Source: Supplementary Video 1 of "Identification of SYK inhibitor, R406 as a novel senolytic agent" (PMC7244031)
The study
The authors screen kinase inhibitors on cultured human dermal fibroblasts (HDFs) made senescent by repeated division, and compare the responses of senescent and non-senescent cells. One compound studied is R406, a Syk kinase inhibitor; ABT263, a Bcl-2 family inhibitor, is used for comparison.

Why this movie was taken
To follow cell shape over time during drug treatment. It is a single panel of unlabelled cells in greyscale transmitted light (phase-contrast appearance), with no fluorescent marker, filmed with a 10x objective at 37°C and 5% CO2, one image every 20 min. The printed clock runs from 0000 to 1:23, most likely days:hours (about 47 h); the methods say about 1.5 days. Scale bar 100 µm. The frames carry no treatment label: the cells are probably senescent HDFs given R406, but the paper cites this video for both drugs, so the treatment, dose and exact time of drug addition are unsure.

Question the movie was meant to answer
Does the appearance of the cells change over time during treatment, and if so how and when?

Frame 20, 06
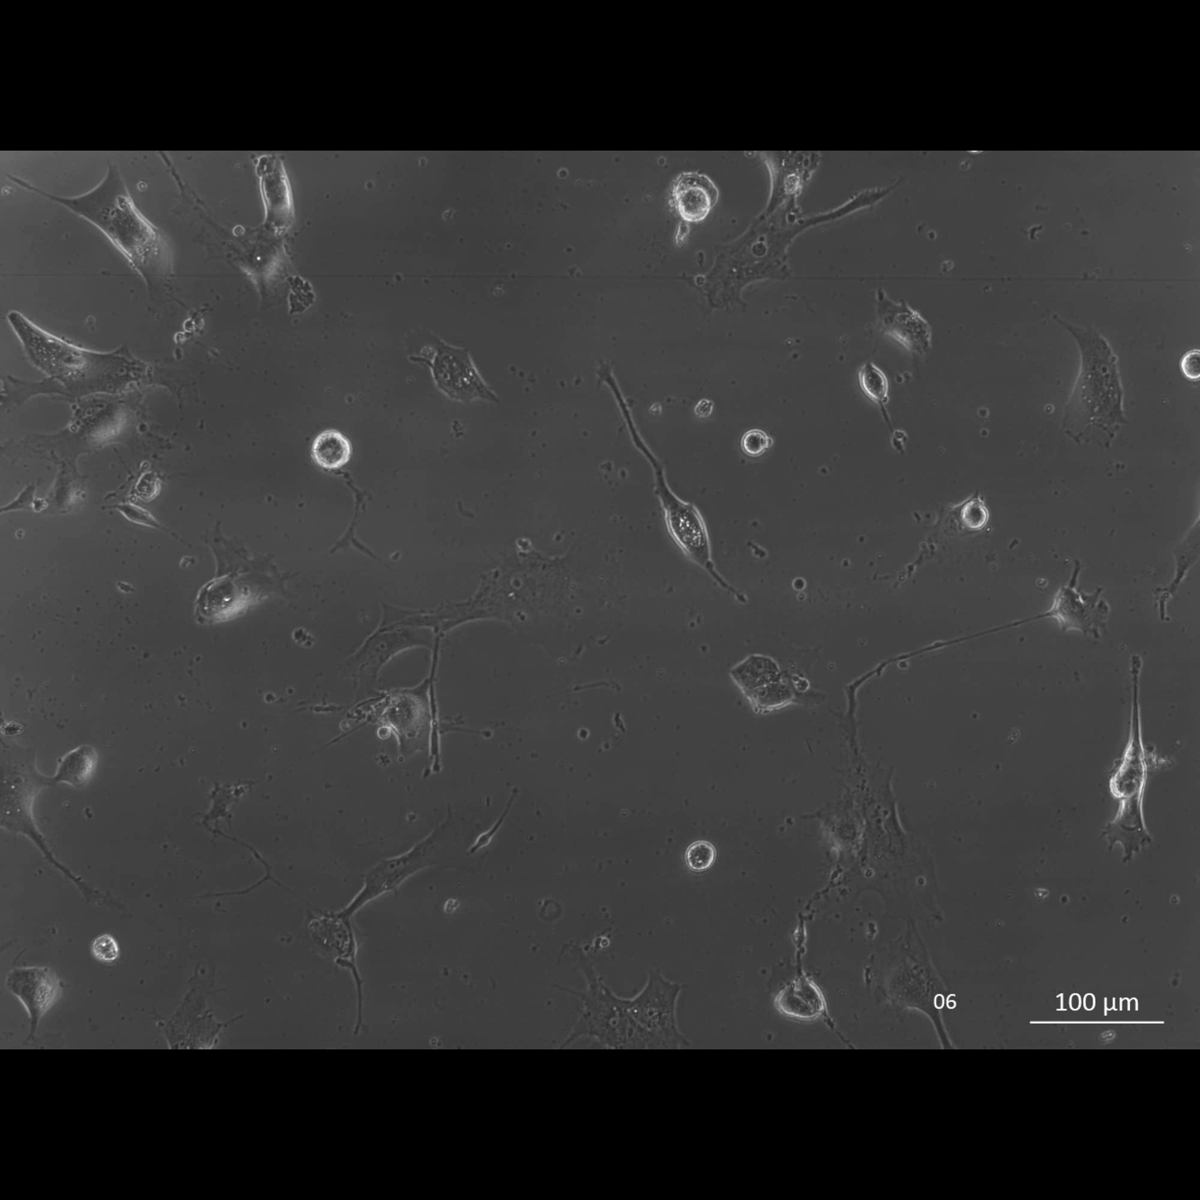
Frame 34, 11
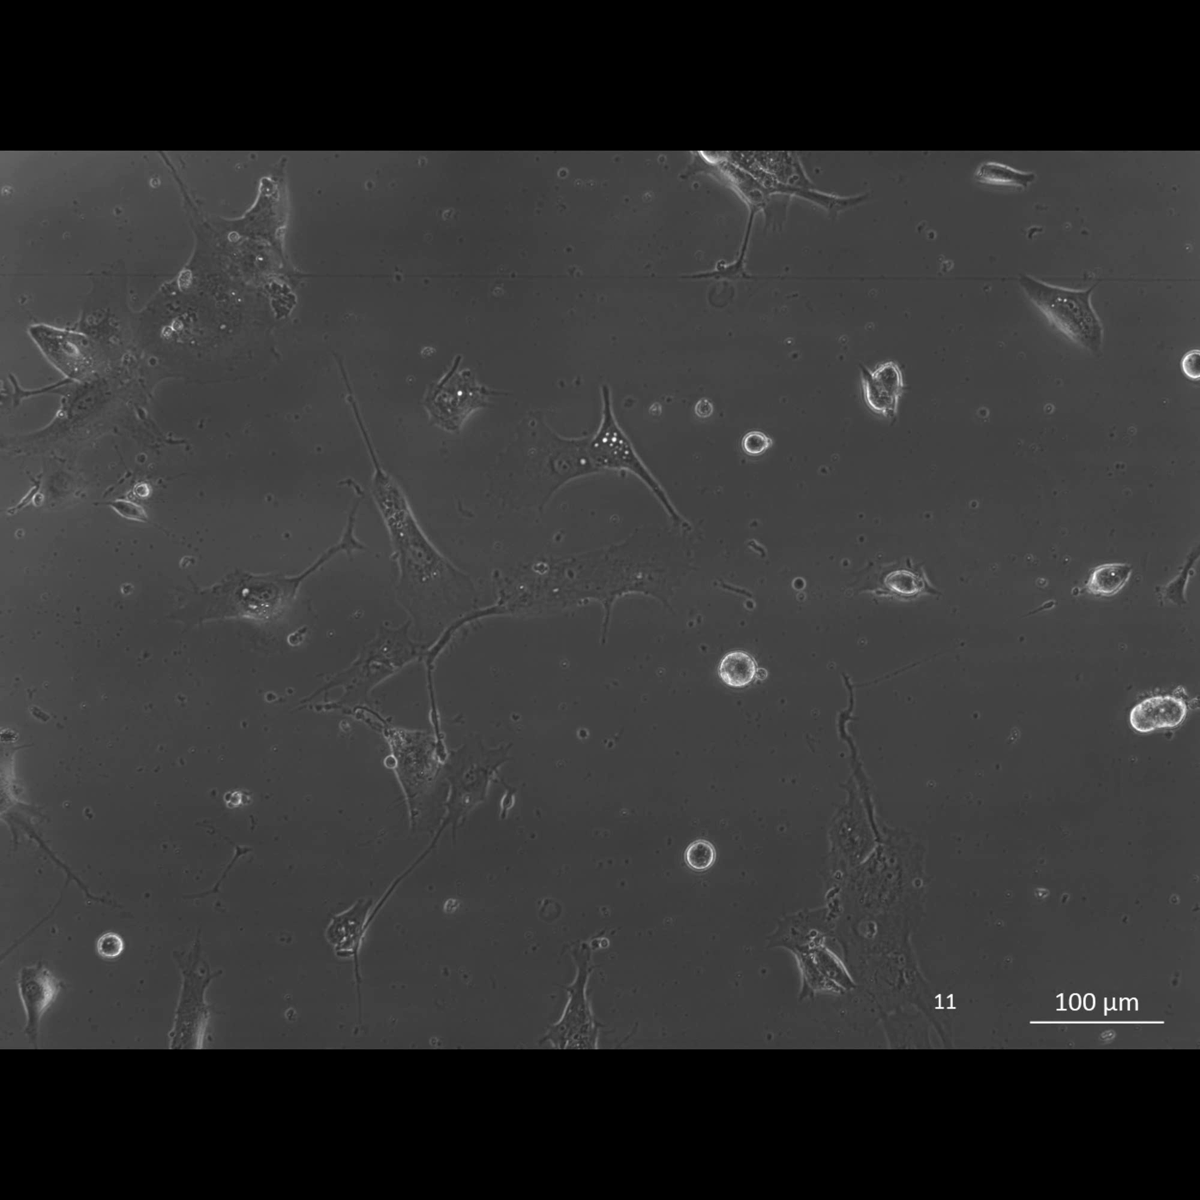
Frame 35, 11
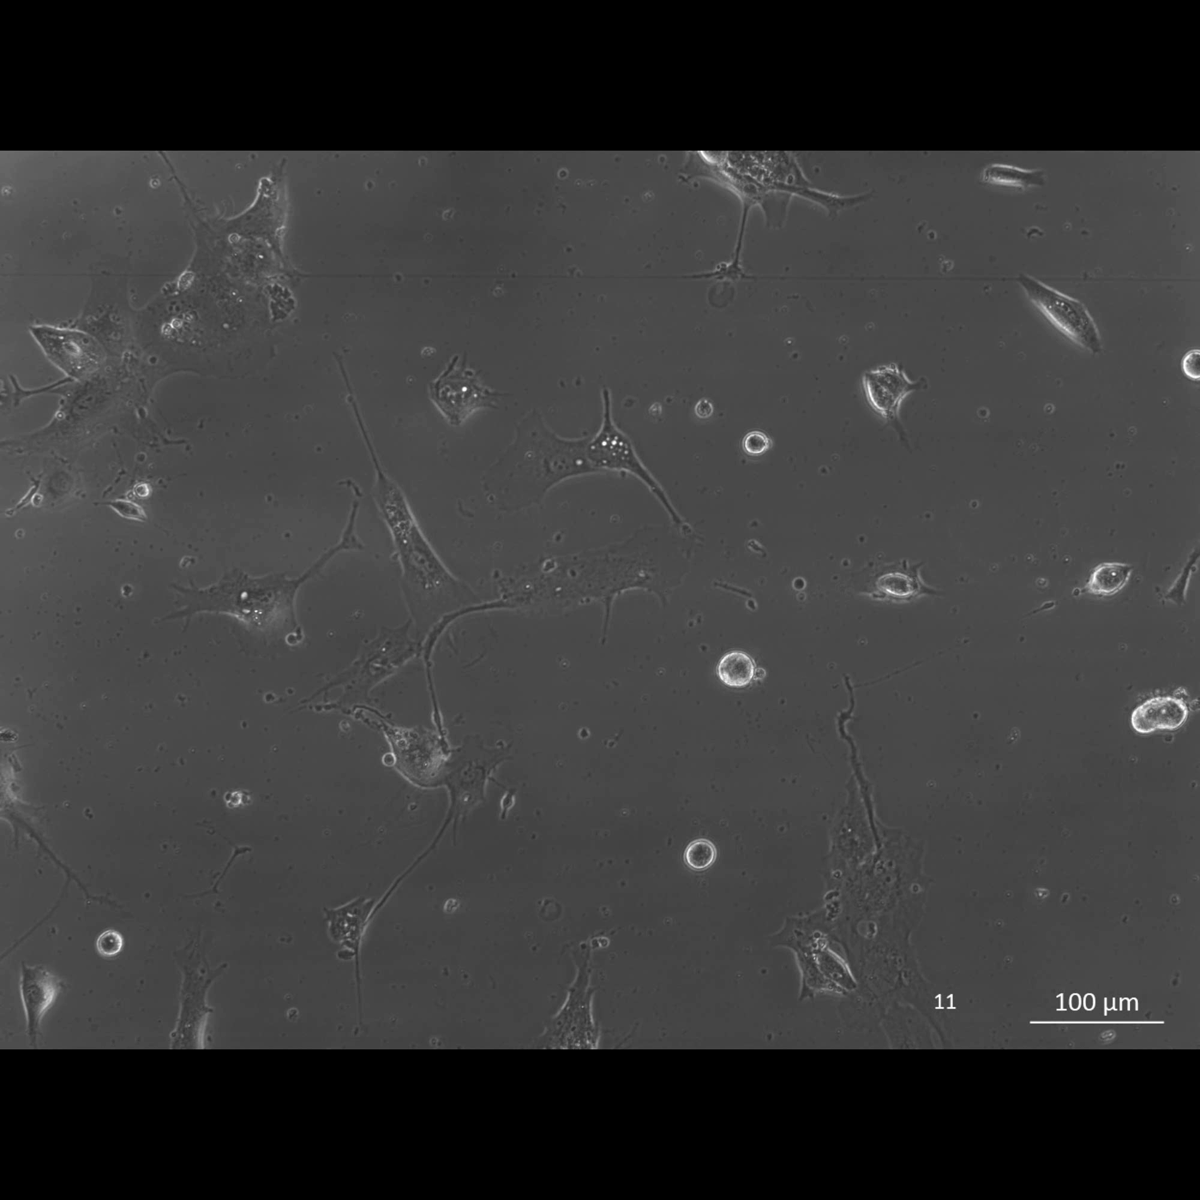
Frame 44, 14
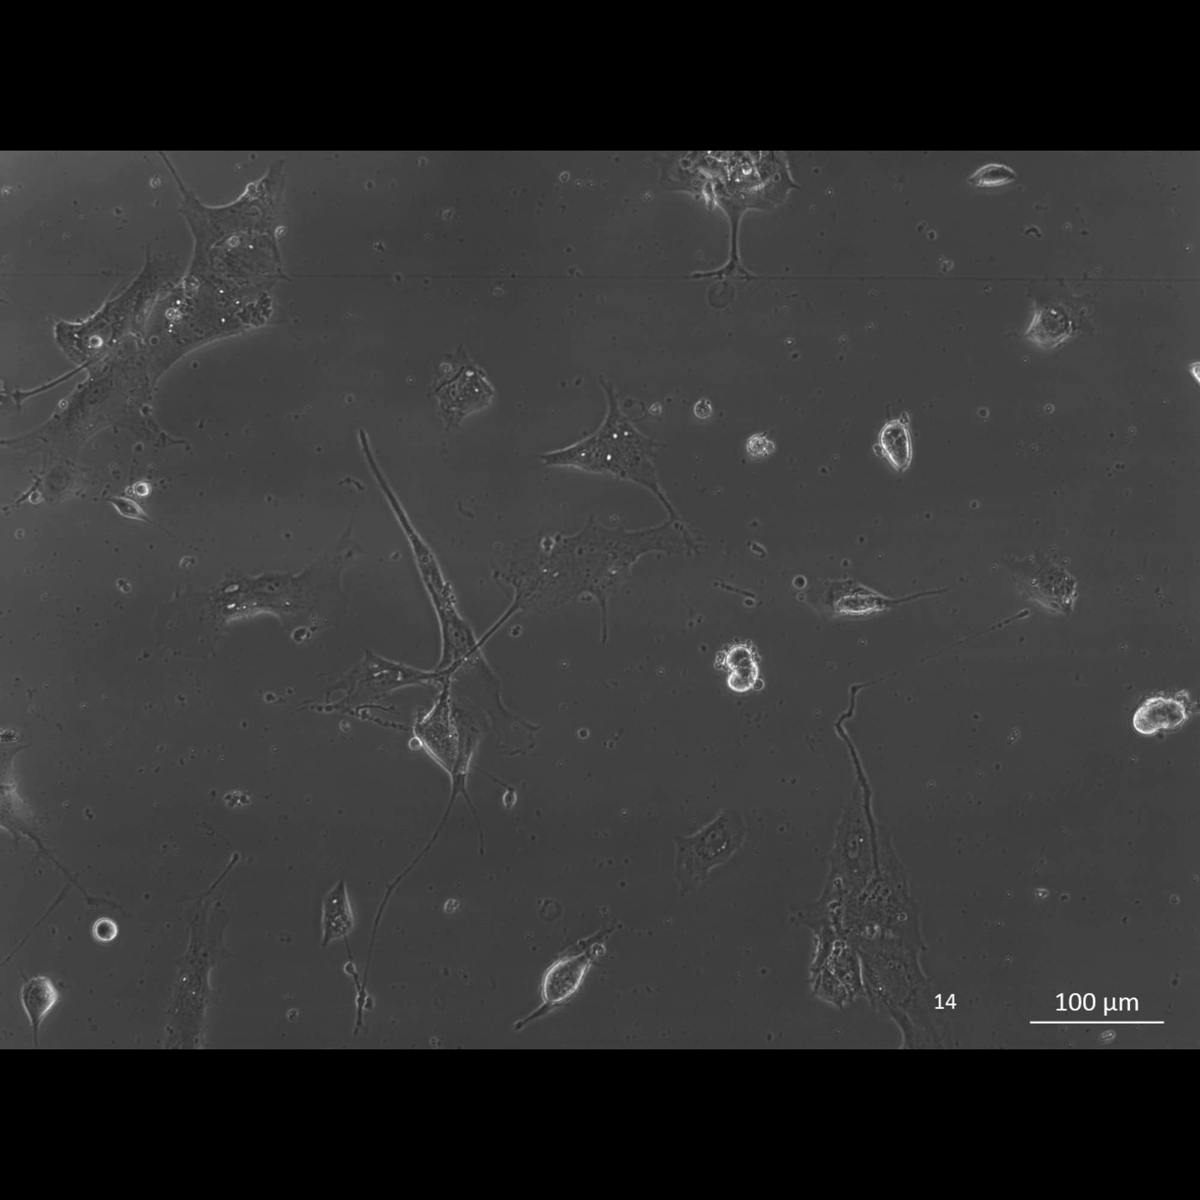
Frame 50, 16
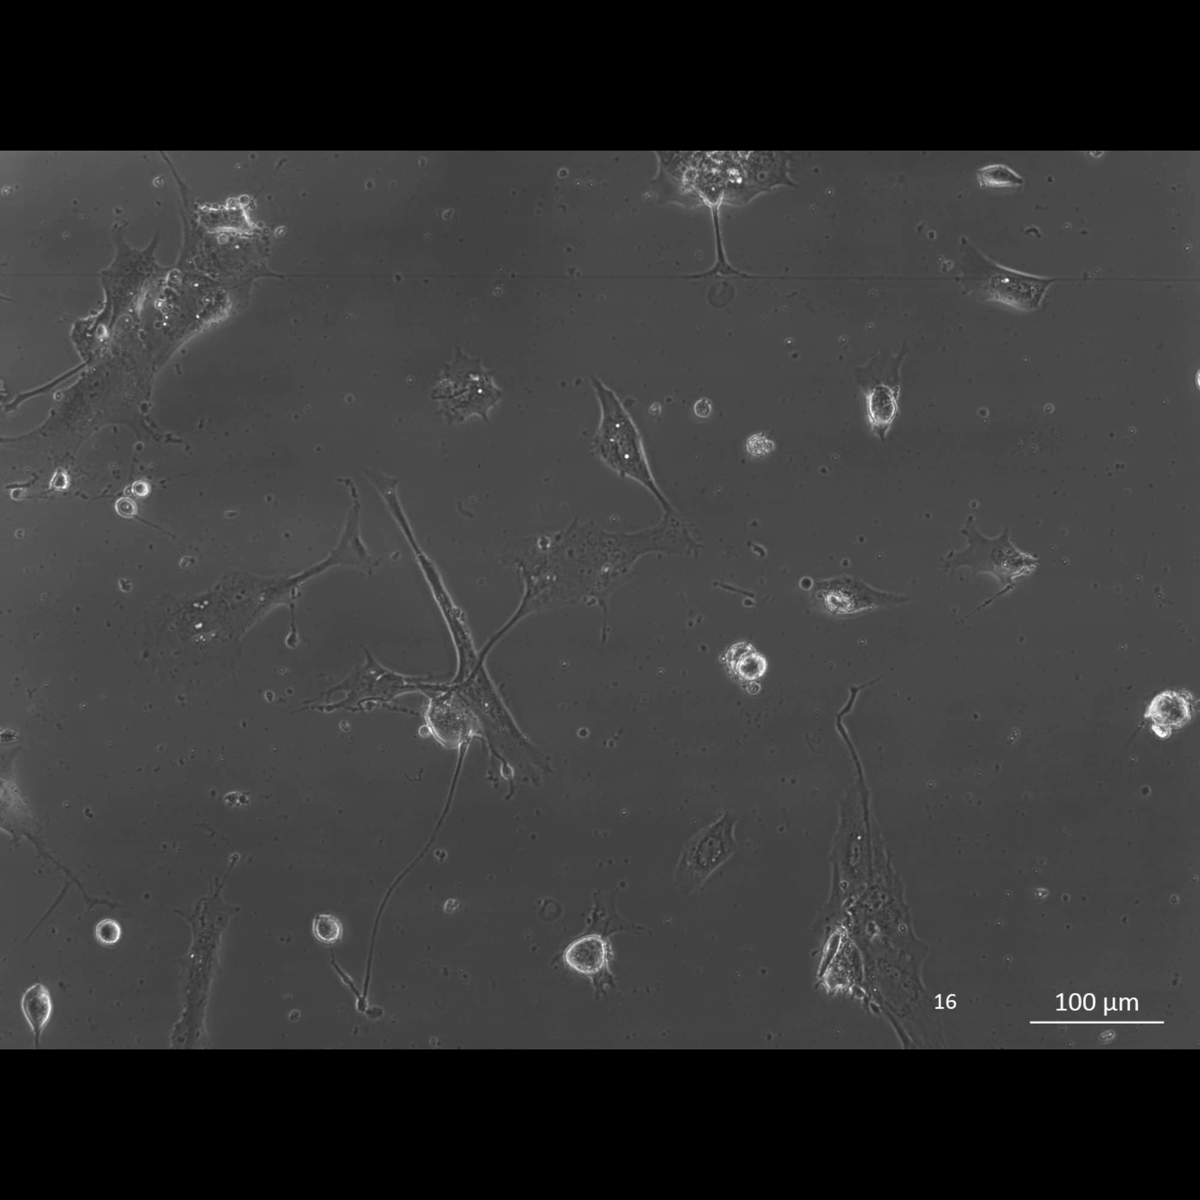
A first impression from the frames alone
Some round-to-flat 'recoveries' end as small, stationary granular patches and may be deaths rather than re-spreading. Seen: three rounded cells lose their bright rim (around clock 05, 12 and 18). Each becomes a low, granular or ragged patch that stays in nearly the same place and stays small to the end, with only modest edge changes. True re-spreaders, such as the cell beside the stranded branch, elongate and send out processes. The notes counted these flattenings as renewed grip. The field-edge lobe that dims at 1:17 leaves a similar granular patch. Inference: loss of phase refractility from membrane failure can mimic spreading, so recovery may be overcounted and death undercounted. Quiescent, poorly spread living cells are the main alternative; the early ragged margin and short process of the upper disc favour life at first.

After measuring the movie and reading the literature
Flattening cells mostly re-spread; one later died
Three of three rounded cells suspected of dying as they flattened had in fact re-spread; two were still changing shape at the end of the film, while the third later contracted, stopped moving and probably died.

No dye marks life or death in this movie, and its treatment is unlabelled; what follows rests on shape and motion. The question was whether three rounded fibroblasts that lose their bright rim were re-spreading or dying. A round cell is bright because it is thick; it can dim by spreading thin or by leaking.

The dimmings are real in 3 of 3 cells. Drift is at most about 1.4 pixels and brightness steps were removed. Two of the three are not inert patches. The upper cell throws out processes, doubles its area from 1421 to 2792 um2 in three frames and wanders; the dim cell doubles from 1015 to 2098 um2 and elongates. Both keep a thin margin that changes to the last frame. Late texture correlation over three hours is 0.45 and 0.59, against 0.99 for debris, though both are slower than a mobile-cell region at 0.22. They are probably alive, small and poorly migrating. Because area can also grow in death, processes and turnover were required too.

The lower-left cell is the informative one. At clock 18 it flattened without a clean area gain, its mask being confused by an attached strand, but it then held a kite shape with taut, changing edges for about six hours. It contracted within one 20-minute step at frames 73-74, its interior stopped changing by about frame 78, and at frames 100-101 it lost its rim without spreading, leaving a frozen granular patch (correlation 0.97). Its thin threads still changed between frames 84 and 98, so the exact time of death is open. The reader was right that this patch is probably a corpse, but attached death to the rim loss about 15 hours earlier. The edge lobe also was already still before losing its rim at frames 122-124 with a clear bleb. One event in another movie looks similar; the third movie was not searched.

So the warning that rim fading can be death holds for 2 events here, yet 0 of 3 named flattenings is best read as a death when it happened. One of the three recoveries was temporary.

The paper reports shrinkage from 3 h or 5 h, lower adhesion, annexin and caspase assays, but no single-cell fates in the passages and figures viewed. The nearest opened paper, PMC6994697, already describes rounding followed by late rupture. What is left is one cell that re-spread and later probably died; cause and drug dependence are untested.

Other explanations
A. Reader's reading, death at flattening: about 4% for upper and dim (against: processes, area growth, displacement, turnover; for: small, slow), about 7% for lower-left at clock 18 (against: 17 frames of changing taut margins; for: no clean area gain, dies later).
B. Lower-left patch is a quiescent living cell: about 8%. For: no dye, threads changed to f98. Against: correlation 0.97 over 3 h like debris, abrupt contraction, rim lost without spreading.
C. Focus or illumination change: about 2%. Nearby debris keeps its contrast.
D. Remodelling in upper and dim cells is passive motion in a corpse: about 5%. Against: coordinated edge scallops and nuclear repositioning.
E. Anastasis (return from executed apoptosis): cannot tell. Rounded cells were smooth, without blebs, which fits simple de-adhesion better.

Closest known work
Nearest: PMC6994697 (opened at passages). Label-free time-lapse with caspase and PI: cells shrink, round, lose contact, bleb, then rupture as secondary necrosis with a steep mass drop; lytic cells stay adherent, bleb, swell and rupture. Same: late membrane failure after shape change. Differs: prostate lines, quantitative phase, no re-spread-then-die cell in passages read. Left as new here: one cell's sequence only.
PMC9047449 (opened at passages): death commonly lowers central phase and increases cell area, so area gain alone does not prove life.
PMC9440251 (opened at passages): senescent HDFs with nintedanib; no time-lapse fates in passages read.
PMC6170572 and PMC5310529 (abstracts only): anastasis; no caspase evidence here.
PMC2648308 (abstract only): FAK/Src/AKT blockade, detachment and apoptosis.

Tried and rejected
Automatic rim-loss search: 266 mostly moving-cell hits, discarded. A stricter freeze search still caught drifting debris and the scale bar and crashed before other3; used only to find the other2 example. A first round-cell count returned nothing; its replacement (long-lived round bodies 4 in main, 1 in other2, 0 in other3) misses known round cells, such as the lower-left one, so absence in the other movies is not claimed. The first lobe ROI straddled two bodies and was replaced. Pre-flattening windows of the fixed-ROI test were ignored because cells were elsewhere. Segmented area of the upper disc after f80 understates its faint lamella.

